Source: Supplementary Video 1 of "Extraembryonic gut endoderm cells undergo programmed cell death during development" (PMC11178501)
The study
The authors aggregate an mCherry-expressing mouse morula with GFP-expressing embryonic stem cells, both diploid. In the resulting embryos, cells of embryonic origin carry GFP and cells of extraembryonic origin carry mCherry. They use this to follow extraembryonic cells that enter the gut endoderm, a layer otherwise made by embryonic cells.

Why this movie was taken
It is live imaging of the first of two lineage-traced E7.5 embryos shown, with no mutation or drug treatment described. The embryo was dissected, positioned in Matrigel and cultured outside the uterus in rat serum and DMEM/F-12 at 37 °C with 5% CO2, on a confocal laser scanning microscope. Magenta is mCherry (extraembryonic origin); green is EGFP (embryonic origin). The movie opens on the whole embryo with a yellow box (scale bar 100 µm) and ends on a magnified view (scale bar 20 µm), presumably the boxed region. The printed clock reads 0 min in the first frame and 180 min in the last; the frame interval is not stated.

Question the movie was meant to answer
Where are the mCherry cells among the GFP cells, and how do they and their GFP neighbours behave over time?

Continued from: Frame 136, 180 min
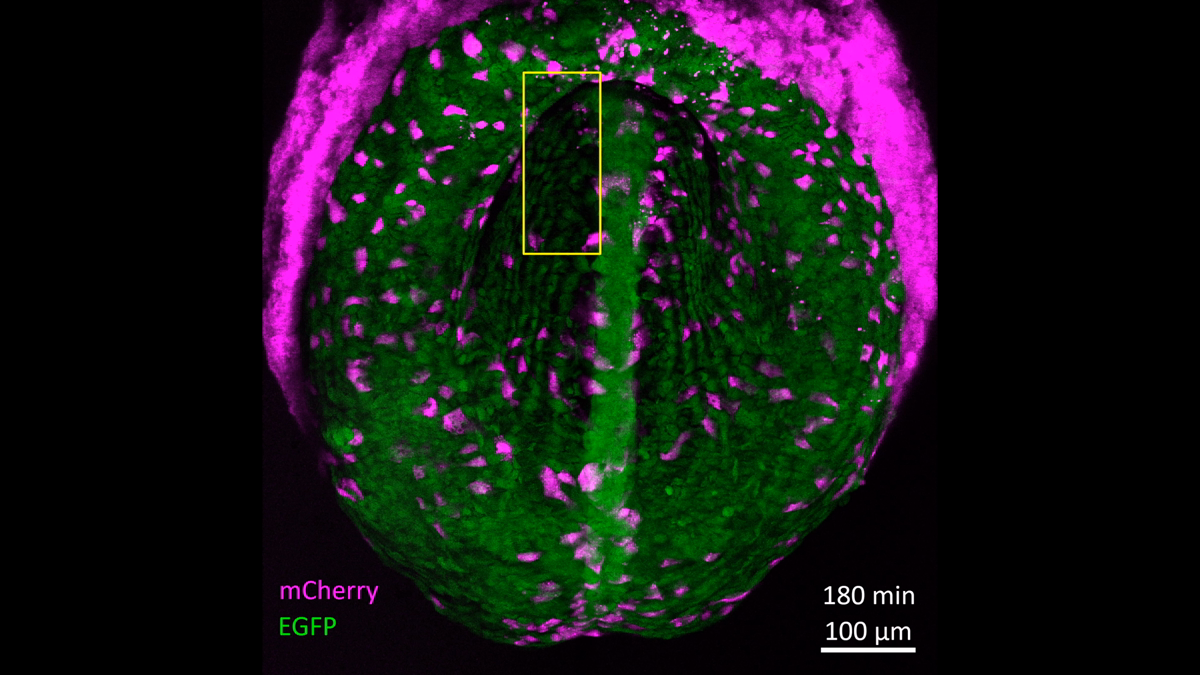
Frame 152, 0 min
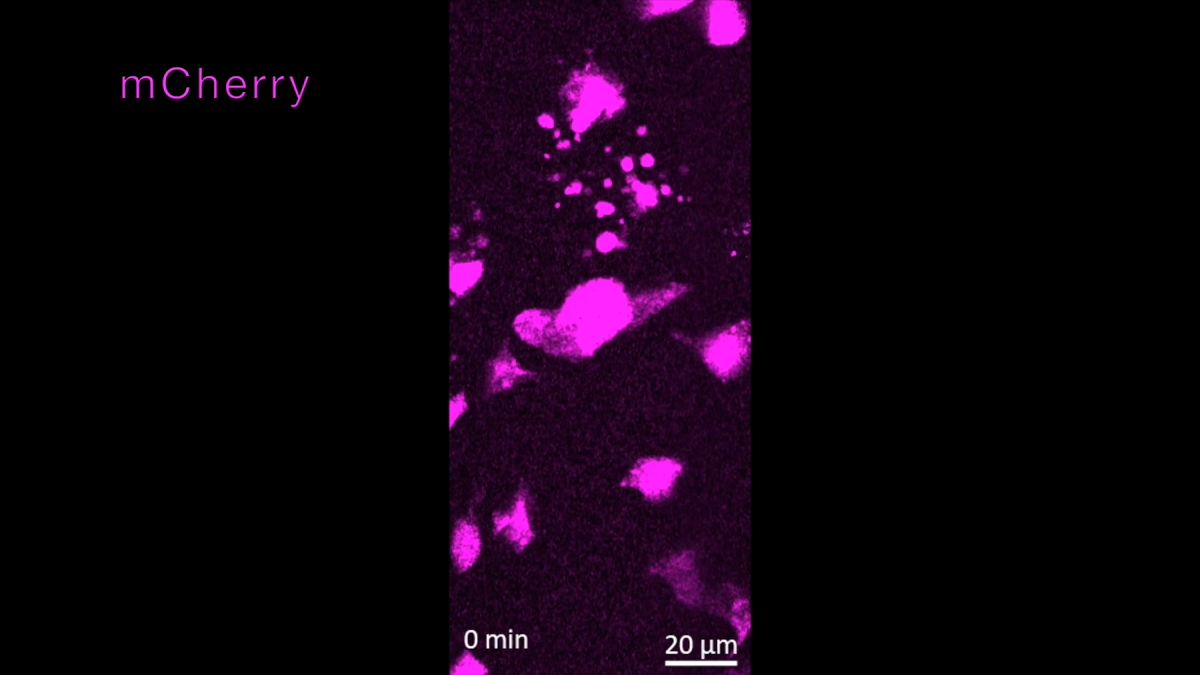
The account returns to the start of imaging, so nothing here follows from 180 min. The field matches the earlier box in size, and mCherry alone shows the extraembryonic-derived cells already in very different states at 0 min.

Near the presumed anterior end, at least one cell has probably undergone apoptotic fragmentation. Smooth, round mCherry bodies about 1–6 µm across lie below a ragged, grainy-edged cell, which may be their source or another dying cell. They spread over roughly 40 µm, wider than most intact mCherry cells here, suggesting that several cells died or that pieces were dispersed among neighbours.

Just behind them, a large, bright mCherry cell body has dimmer extensions on both sides; these could be its own protrusions or overlapping cells. Other compact, angular mCherry cells are intact, so death is selective even within this small area. Without EGFP, engulfment by embryonic neighbours cannot be judged.

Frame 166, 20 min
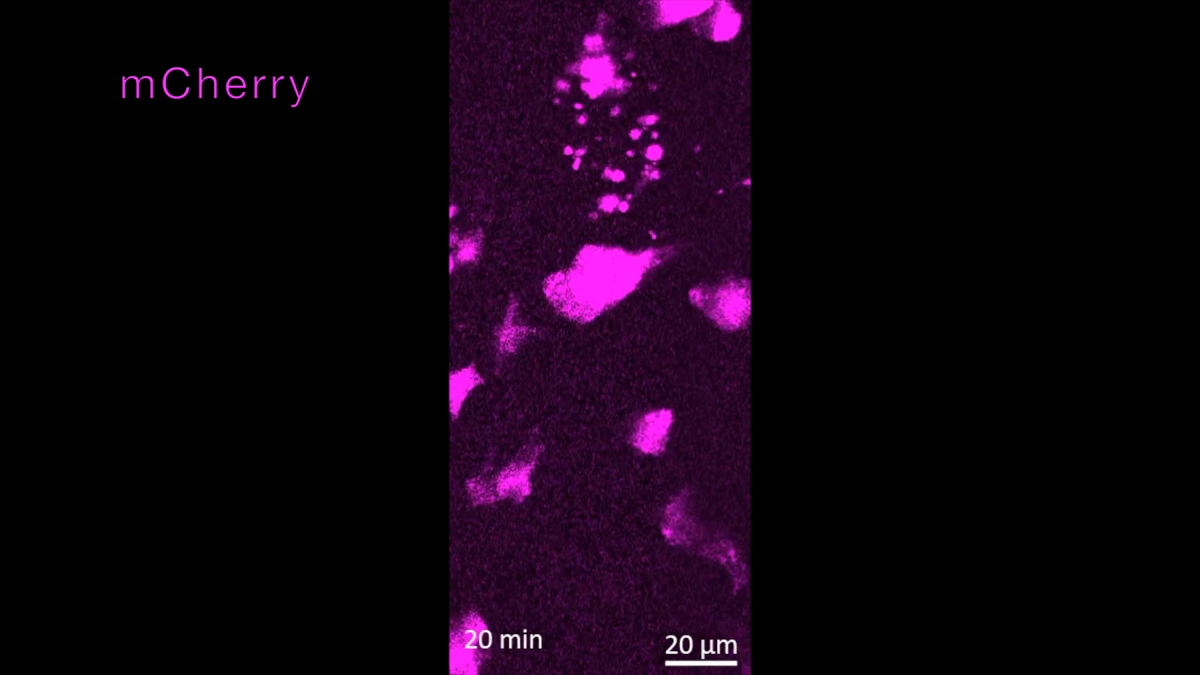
The anterior endoderm shortens along its axis in these first 20 minutes. Intact mCherry cells at the rear move about 13 µm toward the anterior end, the large cell about 10 µm and the ragged cell about 7 µm, while those furthest forward barely shift. This gradient argues against simple drift and fits tissue converging on the site of the later fold.

The ragged mCherry cell appears to be fragmenting. Its bright core has shrunk and rounded bodies now surround it, including one ahead of it, as expected of apoptotic breakup. The existing fragments persist but occupy a narrower area and advance about 10 µm, keeping pace with the large cell, so they are probably held in the tissue, between or inside unseen EGFP cells.

The large cell's side extensions have drawn in, consistent with retraction or with overlapping cells packing together. Two cells along the flank have dimmed, but a focus change could explain that.

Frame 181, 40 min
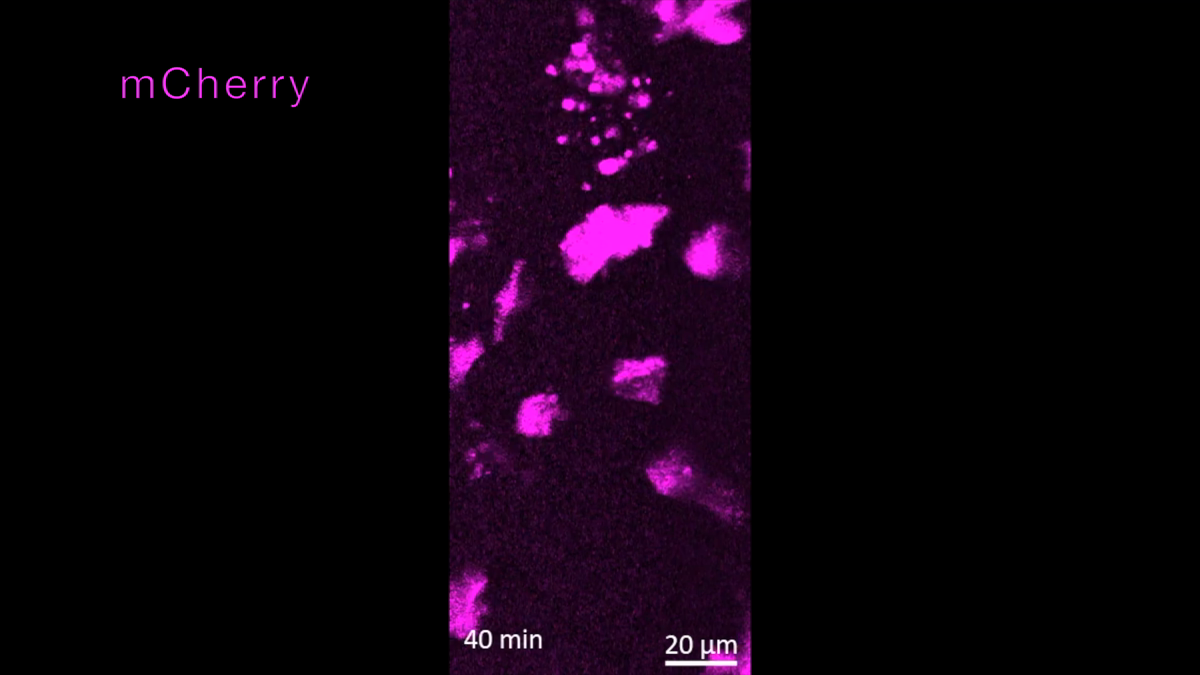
The ragged mCherry cell nearest the fold has now broken up: its bright core is gone, and a loose cluster of round bodies occupies its place. This strengthens the case for apoptosis, though without a death marker. About twenty fragments persist around it, so clearance is slow. Rear fragments advance about 10 µm while those in front barely move, squeezing the debris together as the tissue shortens; it is probably held in the epithelium.

Intact cells further back advance about 12–16 µm, and the large one stays whole despite lying right behind the debris. Along the flank, a formerly dim cell is now brighter and spindle-shaped, arguing against its death. Behind it, two mCherry cells lay side by side at 0 min and in contact at 20 min; one is now compact and has pulled ahead by almost 20 µm, and faint grains lie where the other would be. The grains are probably a dying second cell, although that cell slipping out of focus, or material left behind by the first, is also possible.

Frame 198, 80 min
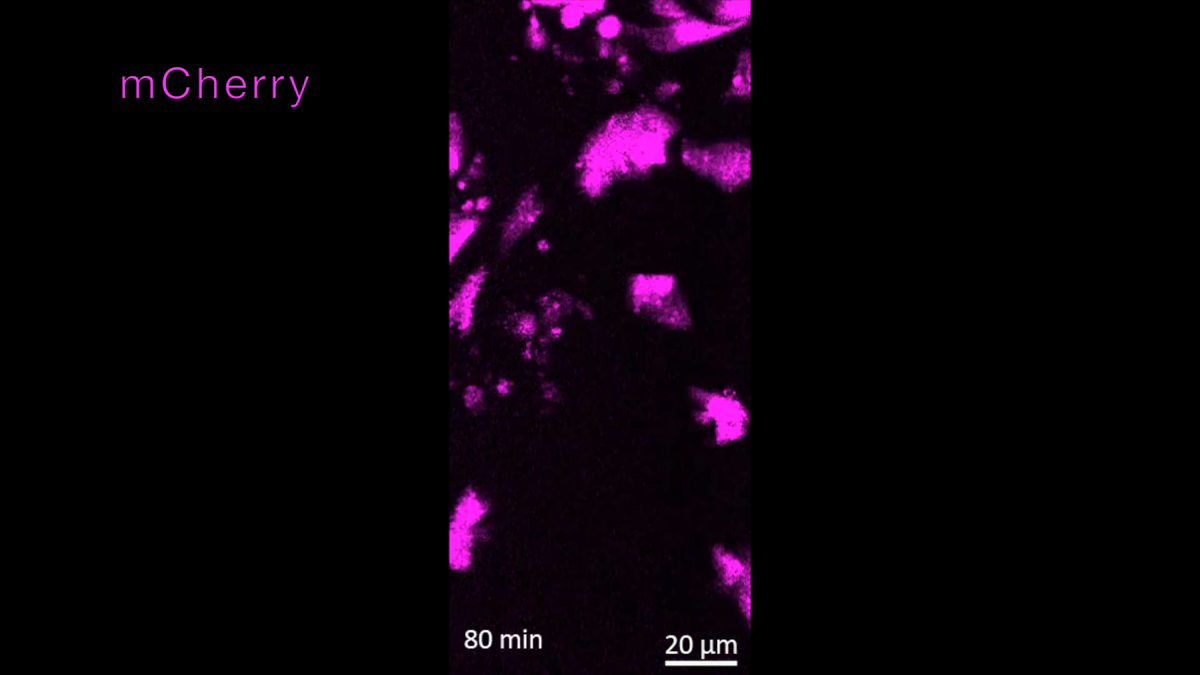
An extraembryonic-derived cell breaks up here within about 40 minutes. The compact mCherry cell along the flank, still whole at 40 min, is lobed and blebbing by 60 min and a spread of dim, rounded bodies by 80 min. That order fits apoptosis better than a focus change, although no death marker confirms it. The grains behind it are now distinct round bodies that advance with the tissue, so they are probably the remains of its former neighbour, which died earlier. Death therefore also strikes well behind the fold, while other mCherry cells stay whole.

The sheet keeps shortening: the large cell and the angular cell behind it each move about 25 µm forward. Debris ahead is squeezed toward front cells that are now stretched across the axis, as if compressed at the crease. Fewer fragments show, through clearance or folding out of view. Because mCherry keeps fluorescing inside lysosomes (PMC3931630), those remaining could already be inside EGFP phagocytes.

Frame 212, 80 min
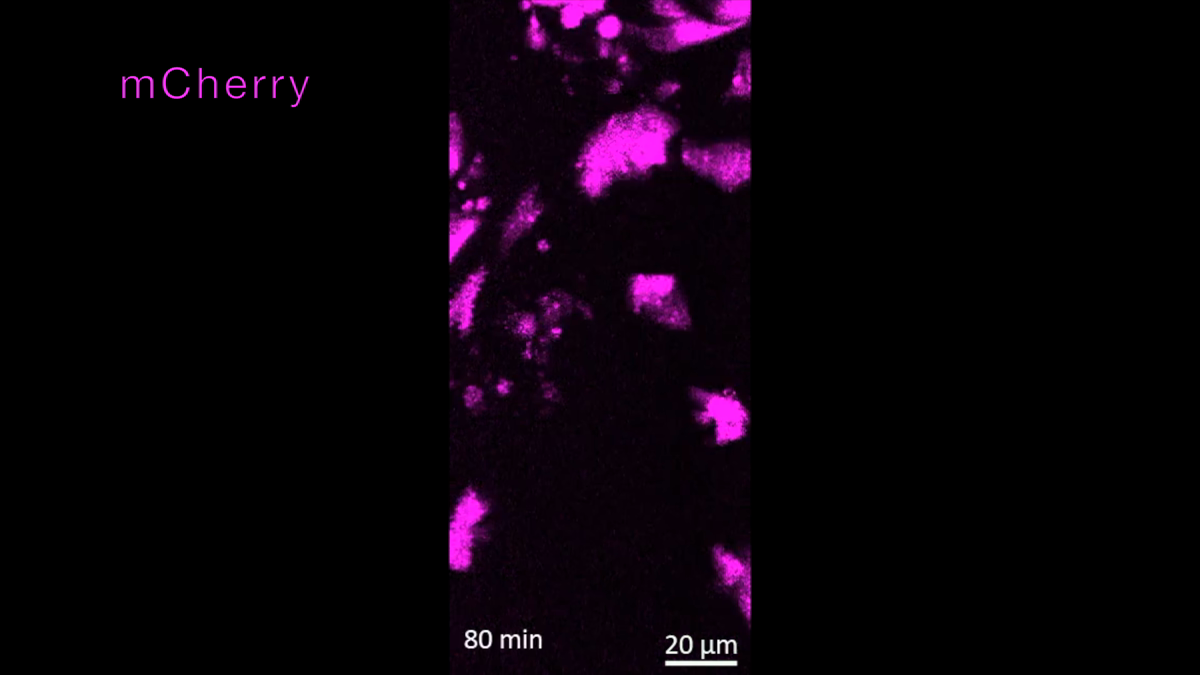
The endoderm has not changed: the clock still reads 80 min and every mCherry cell and fragment keeps its place and outline, so this is the same moment held on screen. It says nothing about whether fragmentation, clearance or folding has paused.

The mCherry remains are not all alike at this moment. Near the fold, some bodies are bright, smooth and round, whereas the cell that broke up along the flank is now dim, speckled patches with a few brighter dots. The smooth bodies may be recently formed, still-sealed apoptotic fragments, and the speckled ones may be leaking or being digested, but depth in the tissue could also dim them. The otherwise intact star-shaped cell toward the rear carries a small mCherry ring at its edge, possibly a vacuole or an early bleb. Rings elsewhere in this embryo came and went without death, so this one is ambiguous on its own.

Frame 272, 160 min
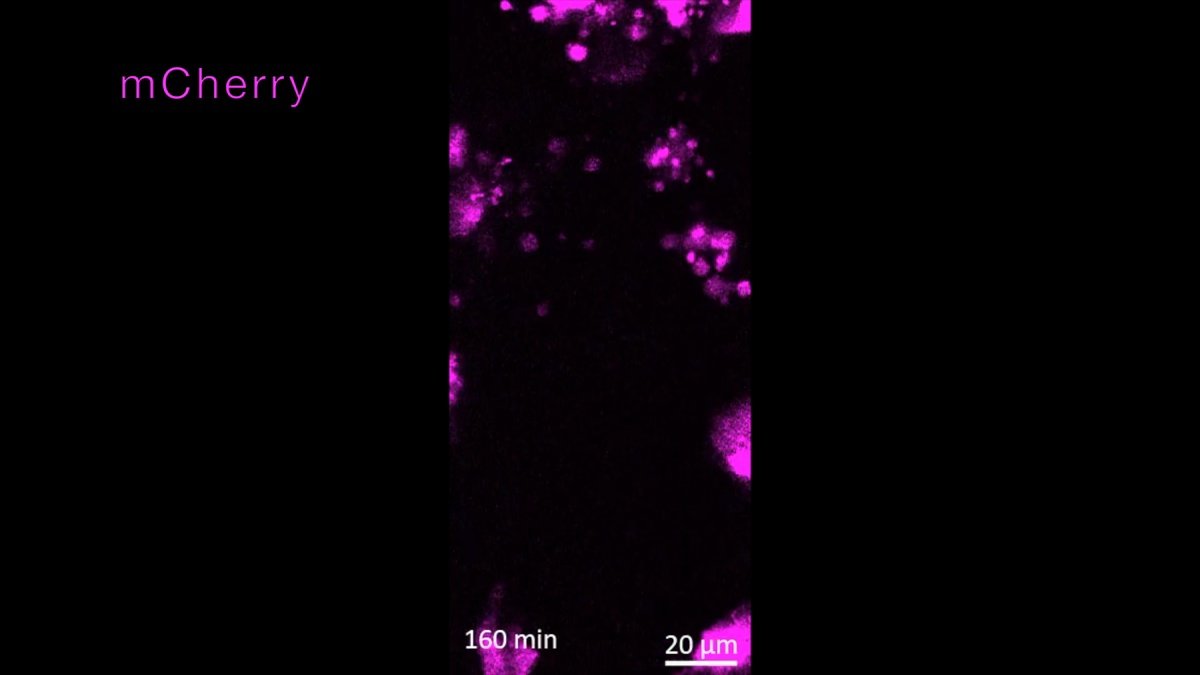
Two more extraembryonic-derived cells break up in the advancing endoderm, at different speeds. The star-shaped cell, whole at 80 min, is a group of rounded bodies by 100 min. The angular cell ahead of it shrinks first, blebs at 120–140 min and is a cluster of small bodies by 160 min. Shrinkage, blebbing and fragmentation in that order strongly suggest apoptosis, in which caspases typically activate actomyosin contraction. The ring on the star-shaped cell at 80 min may have been an early bleb.

Both clusters stay compact while travelling roughly 40 µm forward, so neighbouring cells probably hold or have engulfed them. The flank cell's older debris has dwindled to a few dim dots. Its foremost pieces lie closer to the fold than the two bright clusters do, so sinking out of focus could explain their fading as well as digestion; the few dots left farther back are better candidates for digestion.

The large cell near the crease contracts, then fades almost completely without clear fragmentation, so it probably folds below focus. A rear cell remains intact, so death is still selective.

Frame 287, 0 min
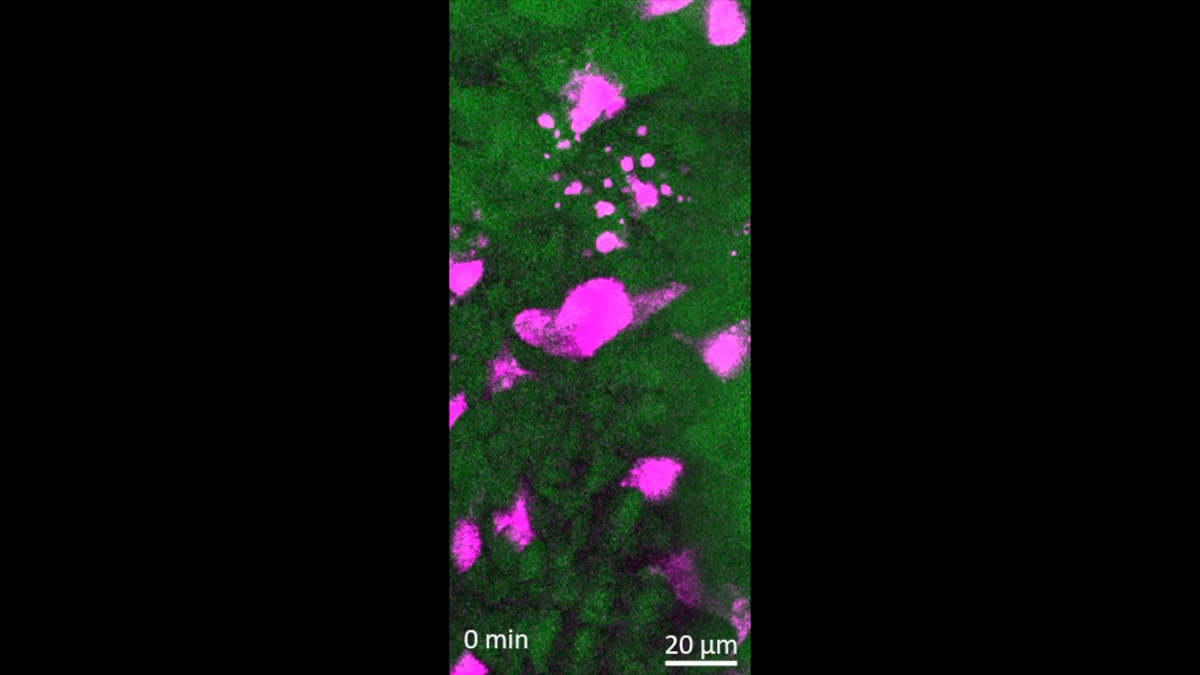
By 180 min, the remains of the two recently fragmented extraembryonic-derived cells are changing differently. The front cluster has blurred into a grainy patch with a few bright dots while keeping about the same total mCherry signal, as expected if sealed bodies leak or merge. The rear cluster still shows distinct round bodies but has lost roughly a quarter of its signal since 160 min, more than the intact cell behind it, so digestion or leakage is plausible, although sinking out of focus could contribute. A compact flank cell is bright and whole and the large rear cell is intact, so death remains selective to the end.

The account then returns to 0 min, now with EGFP. Embryonic-derived tissue surrounds both the mCherry fragments and the intact mCherry cells, with no obvious empty space around the debris. This supports the idea that the remains are held within a closed epithelium, and makes EGFP cells the likeliest to clear them. Their borders are not resolved here, so fragments between cells cannot be distinguished from engulfed ones. No comparable EGFP fragments stand out, but the diffuse EGFP signal could hide them.

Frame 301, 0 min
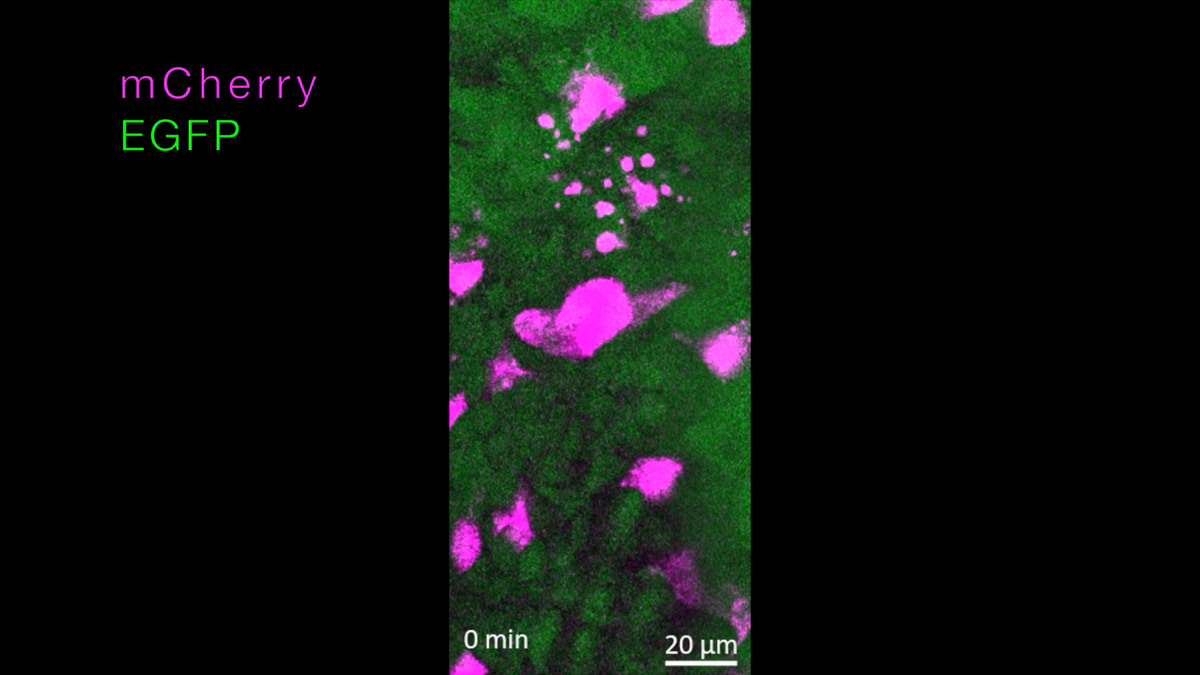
The endoderm shows no change: the clock still reads 0 min, and every mCherry cell, mCherry fragment and patch of EGFP tissue keeps its place and outline. This is one moment held on screen, so it says nothing about whether cells are stable or how fast debris is cleared.

The EGFP tissue is not uniform at this moment. Around the mCherry fragments near the presumed anterior end it is nearly continuous, whereas toward the rear small, elongated EGFP cells stand out between darker gaps. These could be separate cells within the endoderm or cells of a deeper layer, such as mesoderm, caught where the surface curves through the imaging plane. The dim mCherry cell there may therefore lie partly out of focus rather than be dying. If EGFP neighbours do engulf the fragments, later time points should show the pieces keeping their place relative to those cells as they dim.

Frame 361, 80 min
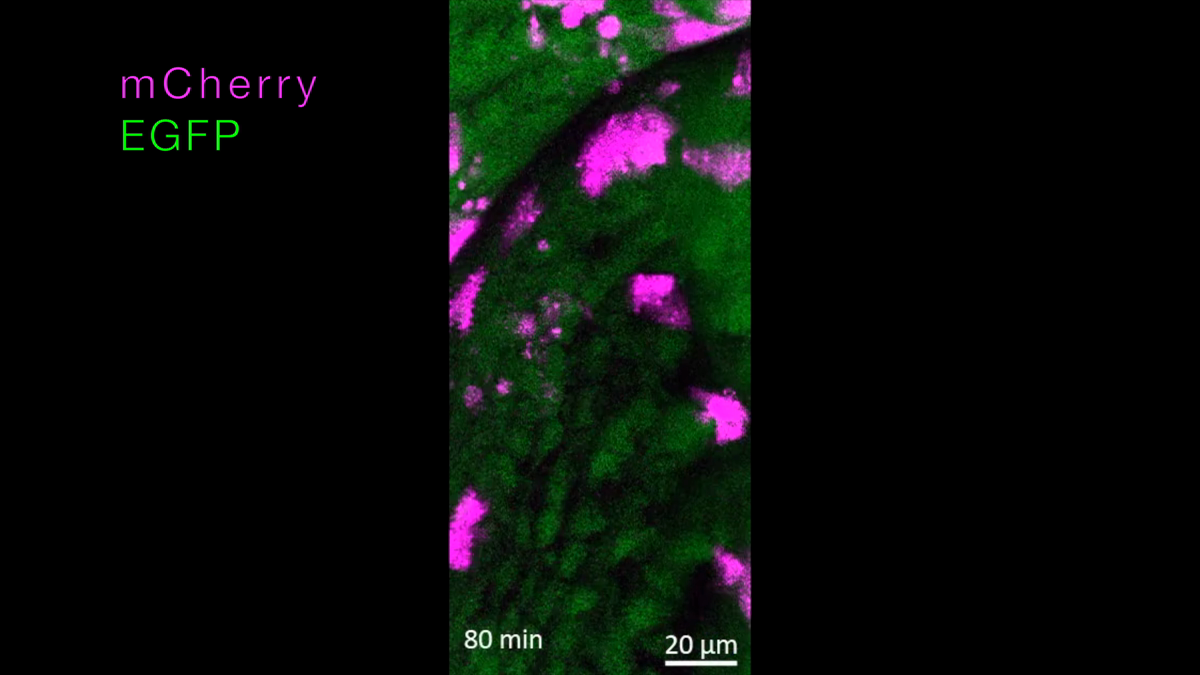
The embryonic-derived sheet is folding through the very place where the mCherry debris lay. A cleft with little EGFP signal starts near the midline by 40 min, crosses the region by 60 min and sharpens by 80 min. EGFP tissue and the large and angular mCherry cells behind it advance about 45–50 µm, while cells in front barely shift. Some round mCherry bodies now sit ahead of the cleft, and few are visible within it. Folding therefore probably accounts for much of the apparent loss here, rather than clearance.

The flank cell gives a better view of death, because it breaks up well behind the cleft. Between 40 and 80 min it goes from whole to lobed to dim bodies, while EGFP tissue stays continuous around it and no lasting hole opens. Embryonic neighbours have probably closed over the space. Faint mCherry haze and dots overlap EGFP signal there, as engulfment would produce, but overlapping depths would look similar.

